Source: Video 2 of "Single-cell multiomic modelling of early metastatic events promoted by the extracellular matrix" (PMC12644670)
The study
The authors grow organoids from primary tumours of patients with metastatic colon cancer. After initial growth in a basement membrane extract (BME, such as Matrigel), the organoids are split and re-embedded either in BME again or in a patient-derived extracellular matrix (pdECM) gel, made from decellularised, pepsin-solubilised human colorectal tissue pooled from 16 patients. They compare the organoids' form, gene expression and chromatin in the two gels.

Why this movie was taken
It is the live recording of organoids in the pdECM gel; a companion movie shows organoids in BME. No pro-metastatic ligand is added. It is greyscale transmitted-light (phase) imaging with no fluorescent marker, one field, one panel. The organoids lie at different depths in the gel, so some are out of focus. The printed clock (read as h:min:s) runs from 00:00:00 to 15:10:00 over 183 frames, about 5 min apart. No scale bar is visible in the first or last frame. The day of culture at the start is not stated.

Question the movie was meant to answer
How do the organoids and their cells behave over about 15 h in this gel, in shape, outline and position?

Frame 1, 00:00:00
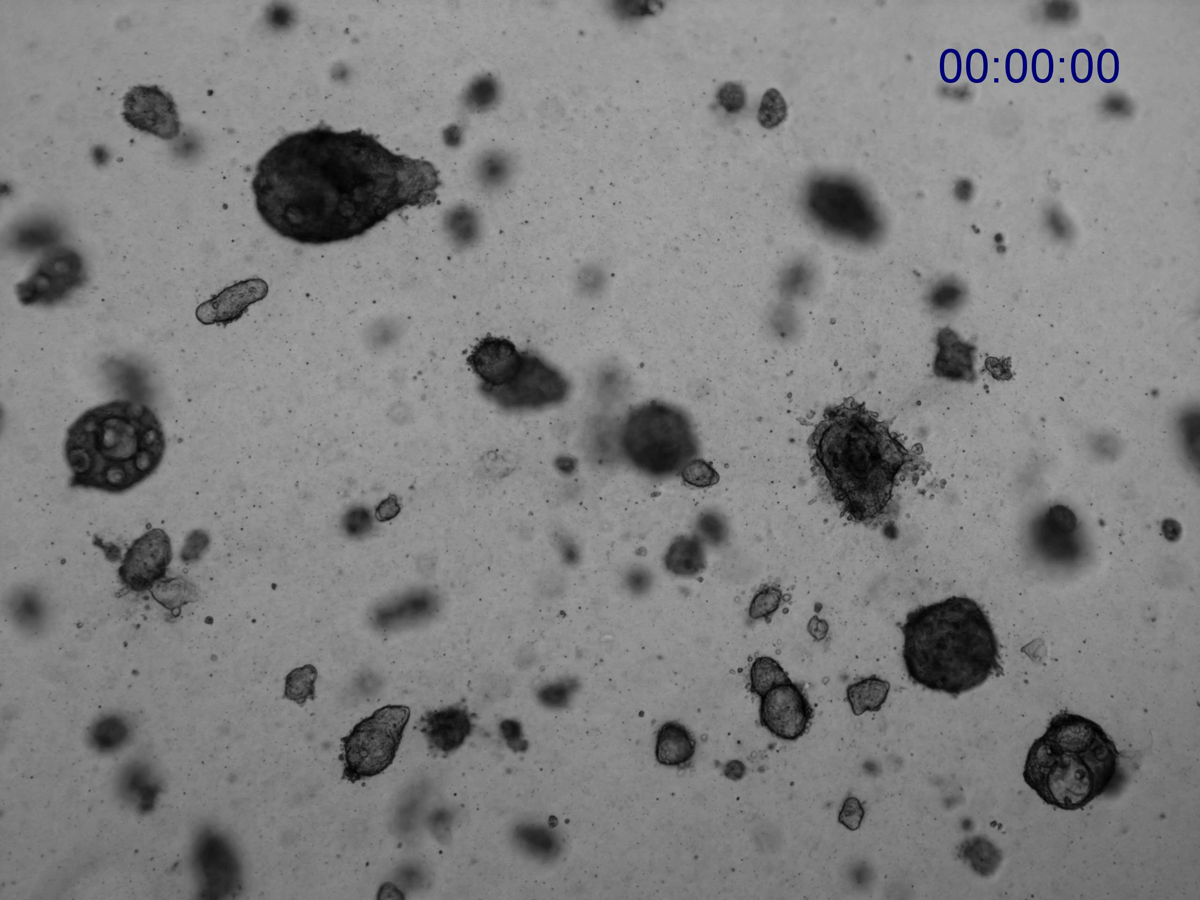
Each body here is an organoid, a clump of colon cancer epithelium grown from a metastatic patient's primary tumour. Such cells normally hold together through E-cadherin junctions, polarise around fluid-filled lumens, and grip the surrounding matrix through integrins, while actomyosin tension keeps the outline smooth. BME supplies mainly laminin and collagen IV, like a basement membrane. The pdECM gel, made from pepsin-solubilised colorectal tissue, is probably richer in fibrillar collagen, which in other carcinomas can favour protrusion and invasion. The movie tests whether organoids in this gel keep their shape and place without any added pro-metastatic ligand.

At the start the population is already diverse. Two organoids hold several lumens, seen as pale rounded compartments within dark walls, so their cells have kept apical-basal polarity. Others are dense and look solid, although thickness could hide a lumen. Many small ones are smooth, but several have angular or tapered outlines, and one large organoid narrows into a paler, rough-edged extension, possibly a group of cells pushing into the gel. Another has a ragged rim with rounded bodies scattered around it. These could be cells leaving or dying cells and fragments being shed; a single frame cannot separate the two, nor show whether anything is moving.

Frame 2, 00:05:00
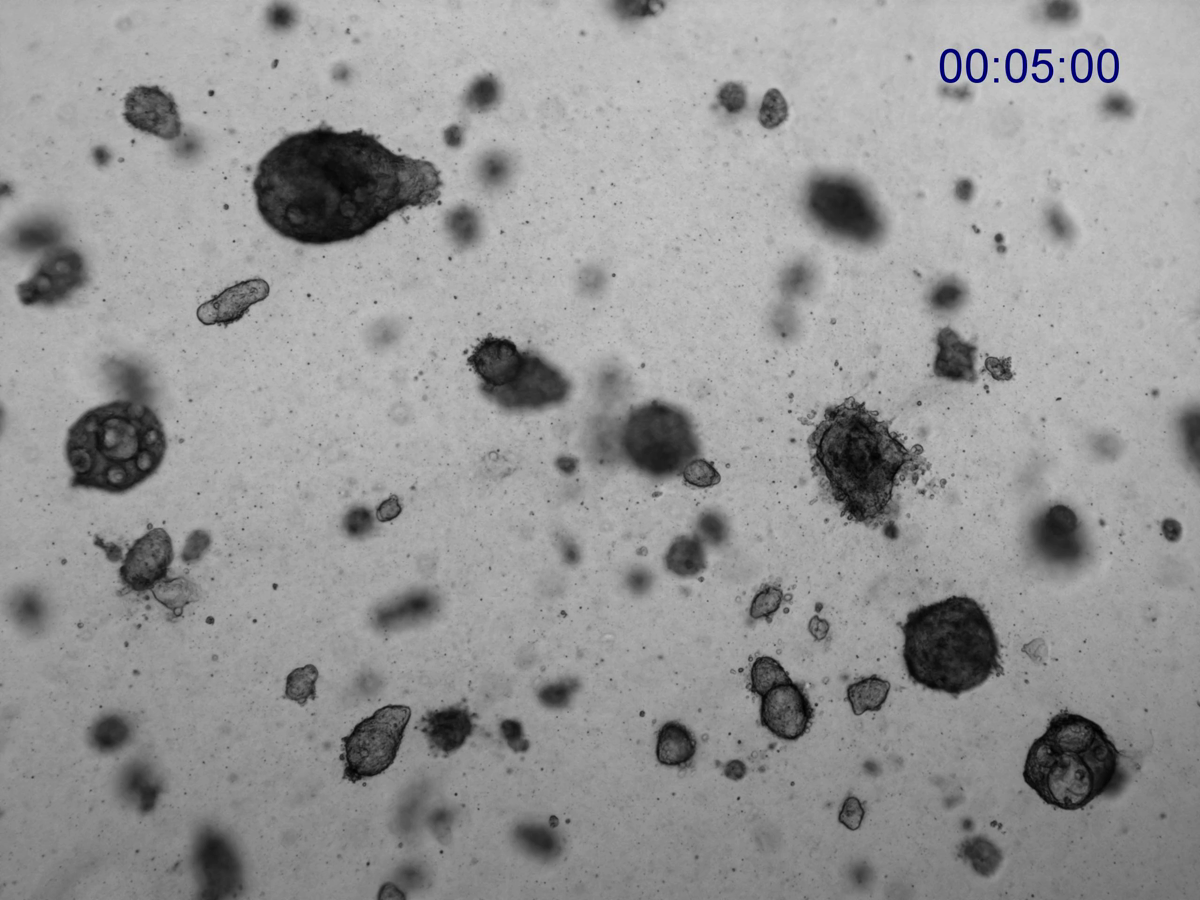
The organoids hold their shape and place over these five minutes. The lumens in the multi-compartment organoids keep their size, so none has visibly collapsed or emptied, and the large organoid's rough extension is neither longer nor shorter. The field is brighter overall, which reflects illumination rather than thinning of the epithelium.

The rounded bodies around the ragged organoid also stay where they were, so they are probably held by the gel or stuck to the rim rather than floating free. That still does not tell living cells from shed, dying ones.

This stillness is expected on such a short timescale: carcinoma cells in 3D gels commonly move only micrometres to tens of micrometres per hour, so five minutes of crawling could go unseen at this magnification. It does argue against fast, large-scale contraction of the organoids or the gel during this interval, and it gives a stable baseline for judging slower movement.

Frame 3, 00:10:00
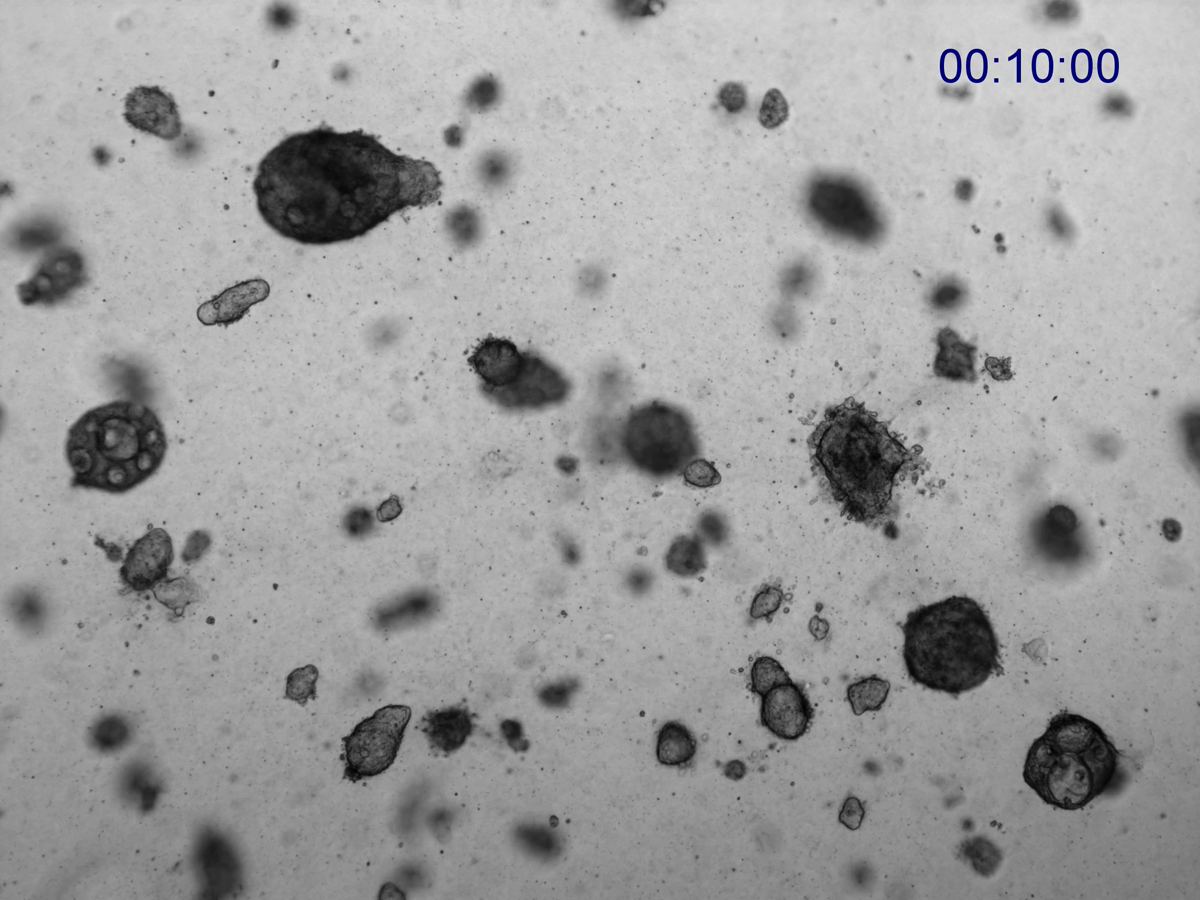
The organoids again keep their outlines, lumens and positions, so over ten minutes their internal tension and their grip on the gel appear balanced. The small angular organoids hold their corners instead of rounding up, which probably means that matrix adhesions or stiff cell-cell contacts resist the actomyosin tension that would smooth them. The two touching organoids keep a sharp boundary, with no sign yet of their epithelia merging.

The first note singled out one ragged organoid, but small rounded bodies also fringe several smooth ones, and the large dense organoid carries short, spiky projections on its rim. These could be blebs, protrusions or shed fragments. Just beyond the ragged organoid's outward rim, a faint branched body becomes clearer among the rounded ones while nearby gel particles look equally sharp as before, so it is probably a thin cell starting to put out processes rather than a change of focus. Nothing has visibly detached, so active invasion cannot be claimed from this interval.

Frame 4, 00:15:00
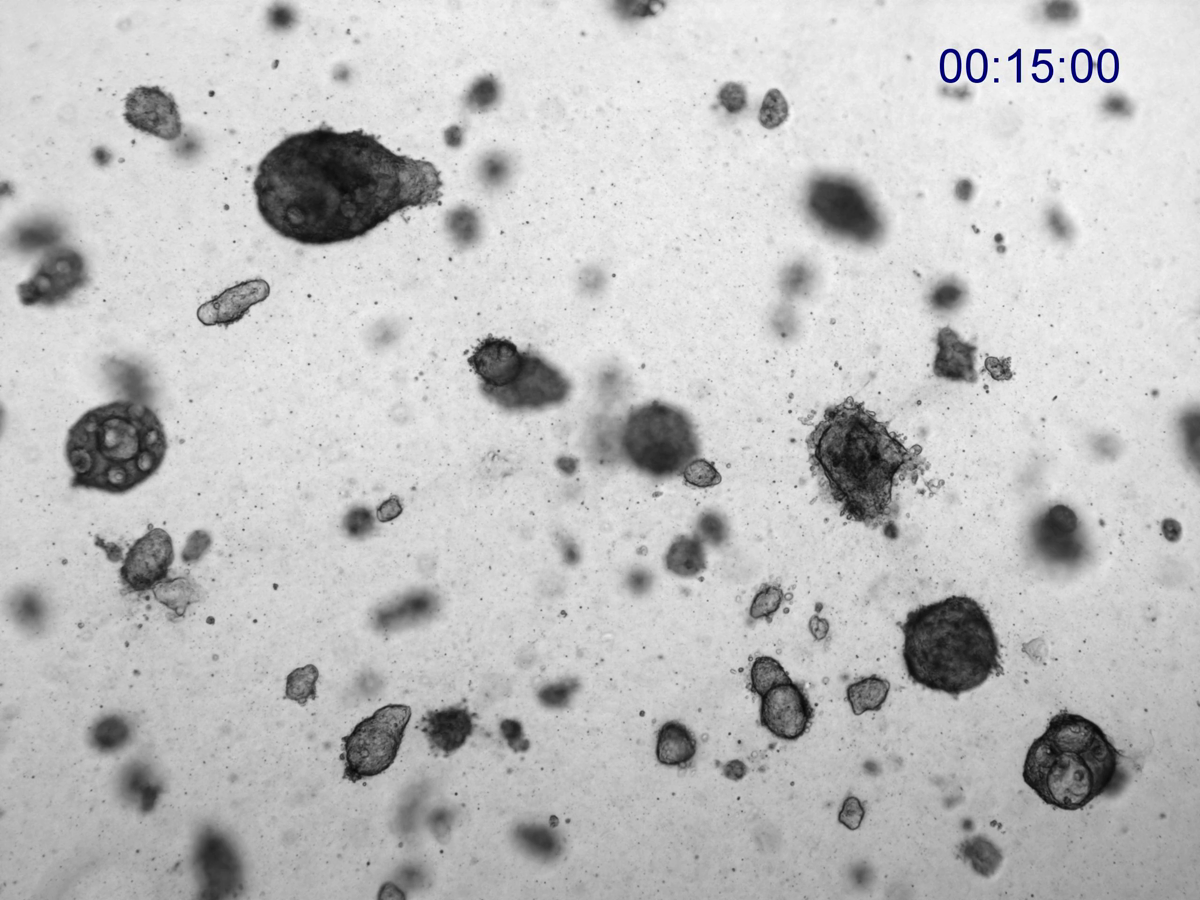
The large organoids remain at rest on this timescale, but one small cell is already active. Just outside the ragged organoid, the branched body draws into a spindle with thin processes, one pointing back toward the rim, while the rounded bodies beside it barely move. Processes that sharpen within about ten minutes fit actin-driven protrusion, so at least one of the scattered bodies is probably a living cell rather than debris.

In the organoid with many lumens, the large central cavity and the smaller ones around it keep their sizes. Any fluid secretion into them is therefore too slow to show or balanced by leak, and the walls between them are holding without fusing. The same organoid keeps one small pointed corner on its rim, which neither extends nor retracts. It could be a stable adhesion to the gel or a single protruding cell.

The large organoid's paler extension also keeps its length and rough edge. If it is a group of invading cells, they are advancing too slowly to see here; it could equally be a fixed shape left from earlier growth or from splitting the culture.

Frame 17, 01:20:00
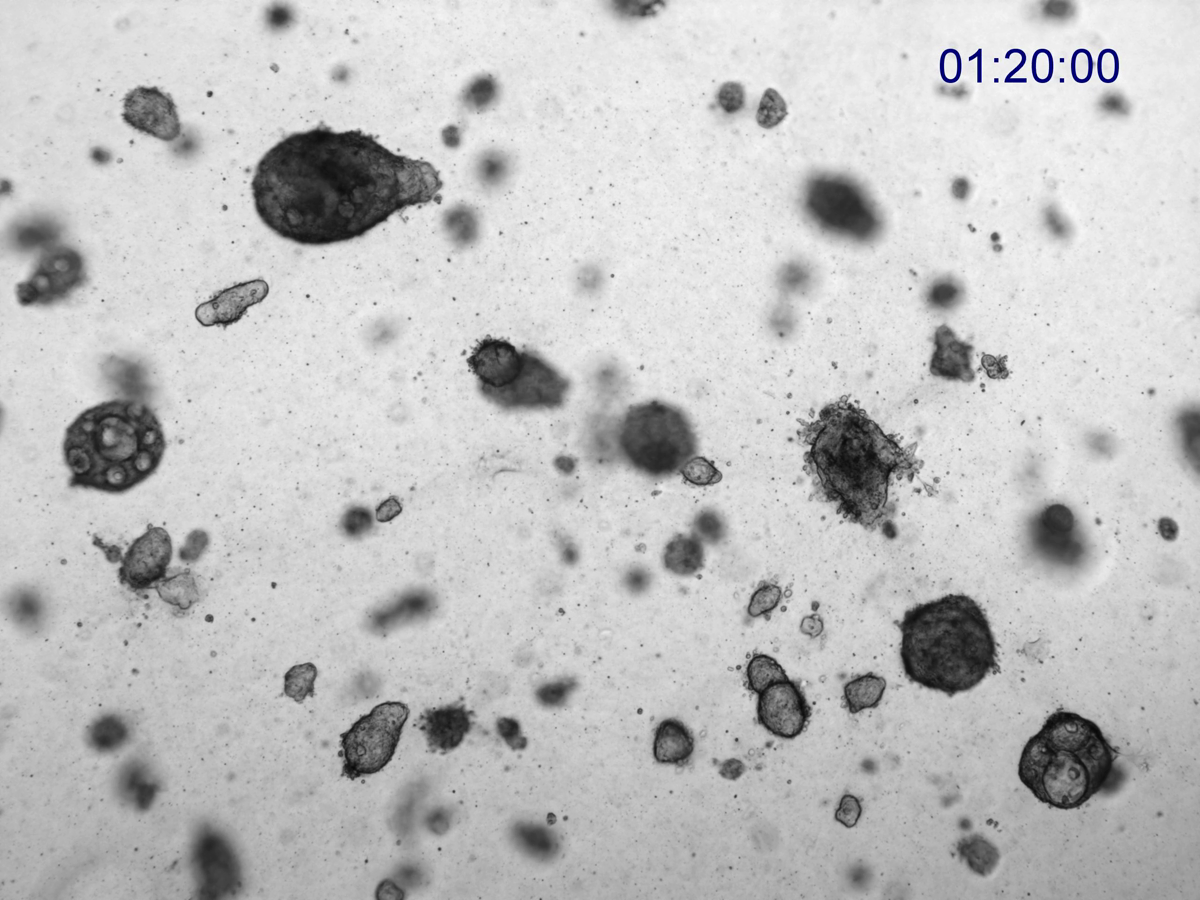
The ragged organoid is remodelling its edge while most large neighbours stay at rest. On its outward side, the spindle cell just off the rim lengthens into a narrow cone joined toward the rim by a thread, and a rounded body on the rim beside it stretches into a point by about 01:15. These are probably living cells extending and gripping the gel, which shedding from a dying rim would not readily explain, although some bodies may still be debris. The fringe facing the central round organoid also widens. No cell has crawled clear of the organoid.

A thin, spread cell lies against the outward side of the lower multi-lumen organoid. It is very faint, with a small granular body and a narrow link to the rim, and its body begins to move outward. It could be leaving the epithelium or only touching it.

A small pale organoid near the dense one loses one of its corners and becomes rounder, probably as its cortical tension outweighs its adhesions. In the lower multi-lumen organoid, one compartment looks rounder and more sharply bounded, from fluid pressure, slight rotation or focus.

The large organoid's extension smooths a little and advances barely measurably. The whole field shifts slightly together, which is drift rather than migration.

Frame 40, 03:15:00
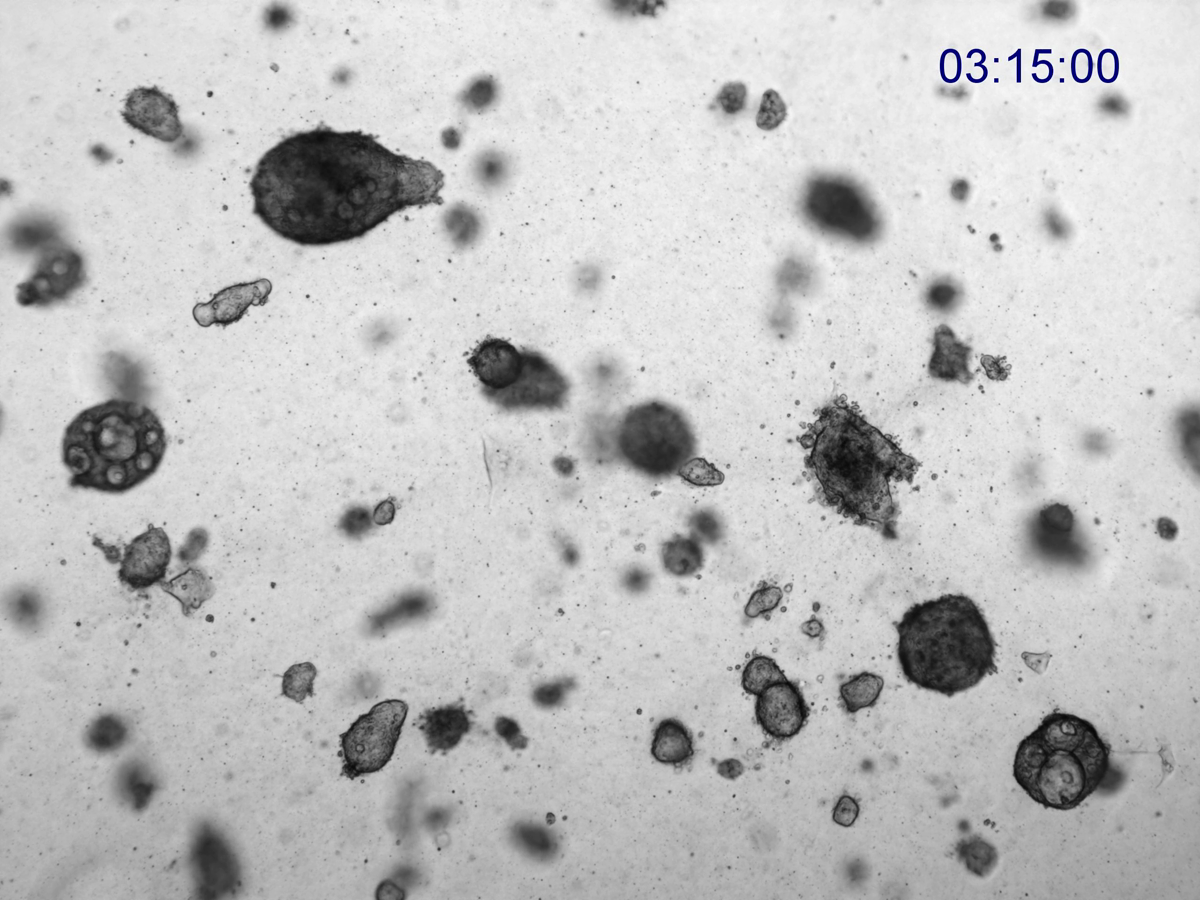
Single cells now travel as well as reshape. A thin cell moves away from the lower multi-lumen organoid until it lies about half that organoid's diameter from the rim, trailing one straight, fine strand that still reaches the epithelium. The strand is probably a stretched tail or retraction fibre, so this looks like a cell that crawled off the organoid, although earlier arrival from elsewhere cannot be excluded.

Traffic also runs inward: a small slender body crosses the gel to the ragged organoid between about 01:15 and 02:30 and merges with its rim, and the spindle cell on the outward side retracts into the rim by about 02:40, leaving a tight cluster beside a deeper notch. Protrusion there is therefore reversible. From about 02:55 a new thin process rises from the rim farthest from the dense organoid.

The pale sheet-like piece beside the organoid below the many-lumen one stretches between sharp corners, one still tethered to its neighbour. The flat object near the dense organoid first spreads into a long quadrilateral by about 02:00, then compacts into a triangle, as a cell shifting its grip would. A flat cell beside the central round organoid forms a broad, curved edge. The rod-shaped organoid gains bulbous ends.

The large organoid's extension looks smoother but barely longer, and the main lumens persist.

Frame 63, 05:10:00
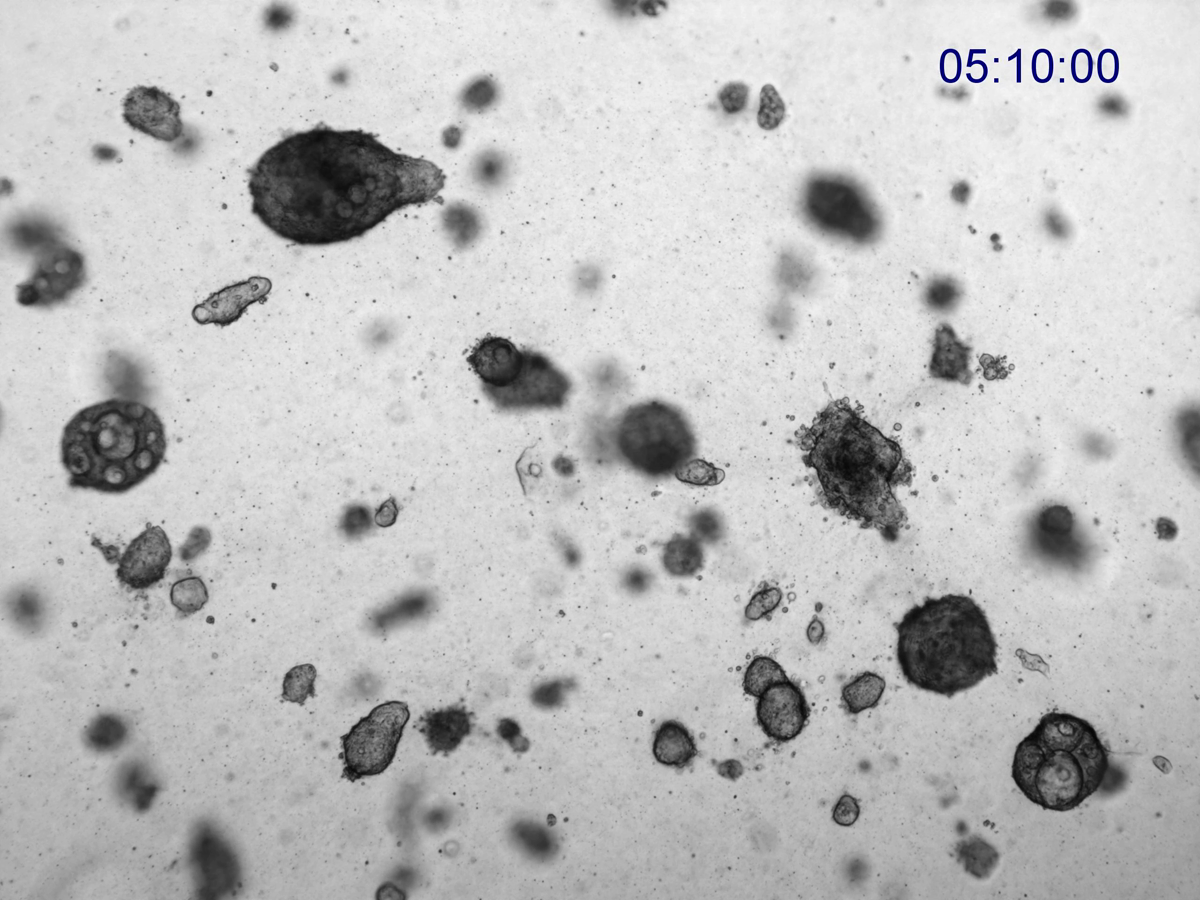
Several spread groups and cells now let go of the gel or of their neighbours and round up. The pale sheet beside the organoid below the many-lumen one loses its tether to that neighbour by about 03:55, then withdraws its corners and is a smooth round body by about 04:50, now separated by a gap. Probably its adhesions released while cortical tension and cell-cell contacts drew it together. The cell that left the lower multi-lumen organoid does the same: it rounds into a smooth oval after about 04:20, while its straight strand stays behind, still pointing to the epithelium. The compact triangle near the dense organoid lengthens again, so it is probably a motile cell.

The clearest steady migration is by a thin, flat cell beside the central round organoid. It advances toward a small, blurred dark body with its curved, sharply outlined edge at the rear, while its neighbours stay put, so drift cannot explain it. Its flatness suggests that it crawls on a surface or gel interface; whether it is a tumour cell is unknown.

The ragged organoid's notch partly fills, and a thin process, probably a cell's, lengthens from its rim. Large organoids hold their lumens and have grown slightly, by about 2 to 10% in outline area since the start. The big organoid's extension advances only minimally.

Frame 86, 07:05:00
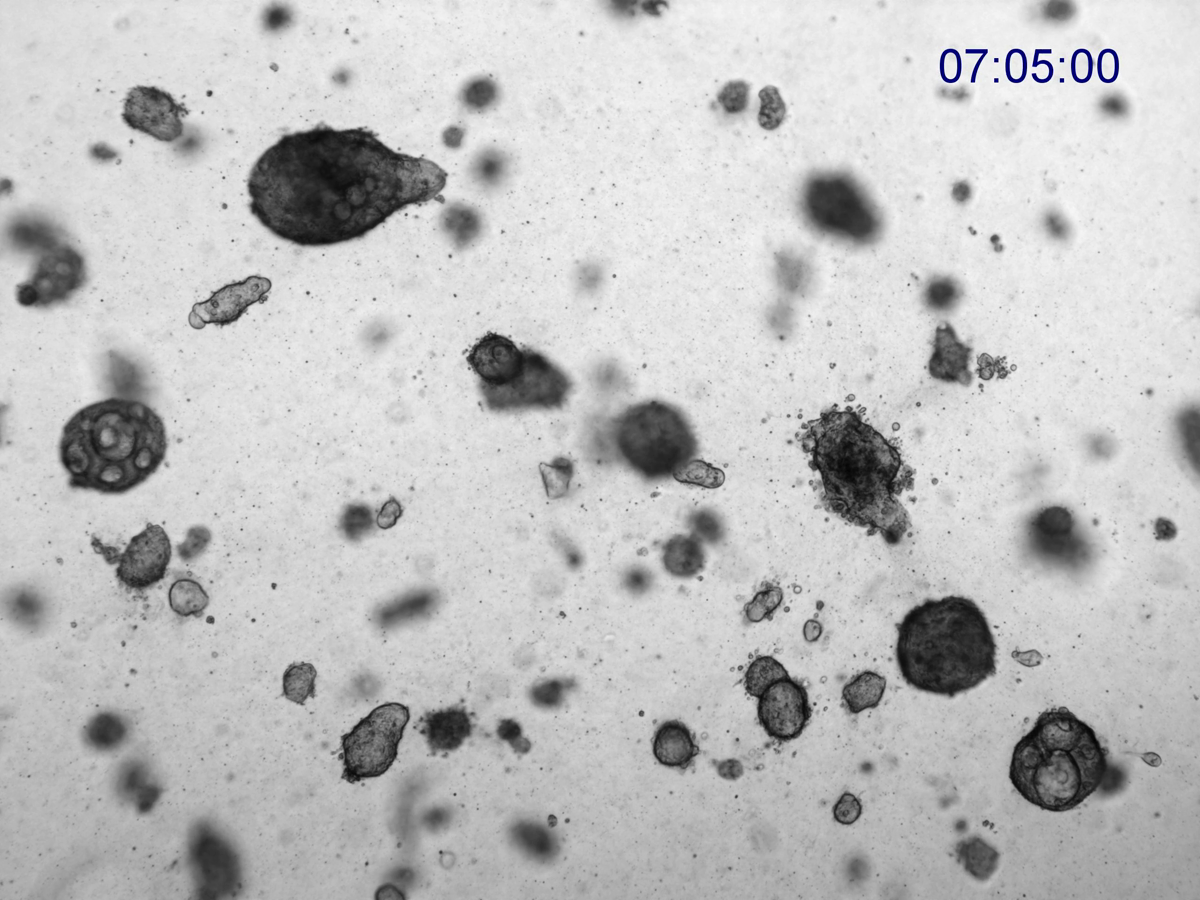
The ragged organoid sends thin cells in and out of its rim. The process on the side farthest from the dense organoid thickens into a small body by about 05:45, then shortens back into the rim by about 06:05. From about 06:20 another thin cell extends from the rim facing the central organoid, with a small fan-shaped front and a fine thread behind; by 07:05 its front lies well clear of the rim. This is probably a protruding cell starting to leave, so the fringe is not only debris.

The flat cell beside the central round organoid reaches the small dark body at about 06:10, where its broad, thin edge narrows to a wedge, and it draws up into a compact triangle. Retraction of its spread edge, probably by actomyosin, would explain the change. The dark body is blurred, so the two may overlap at different depths rather than adhere.

The oval cell near the lower multi-lumen organoid moves back toward it along the line of its old strand and regains a tapered end, so its departure was reversible. The slender cell beside the dense organoid shortens into a teardrop. The rod-shaped organoid pushes out a clear lobe at one end, perhaps a bleb or local swelling.

The large organoids keep their places and main lumens, although one small compartment of the many-lumen organoid fades, by rotation or focus. The big extension hardly advances.

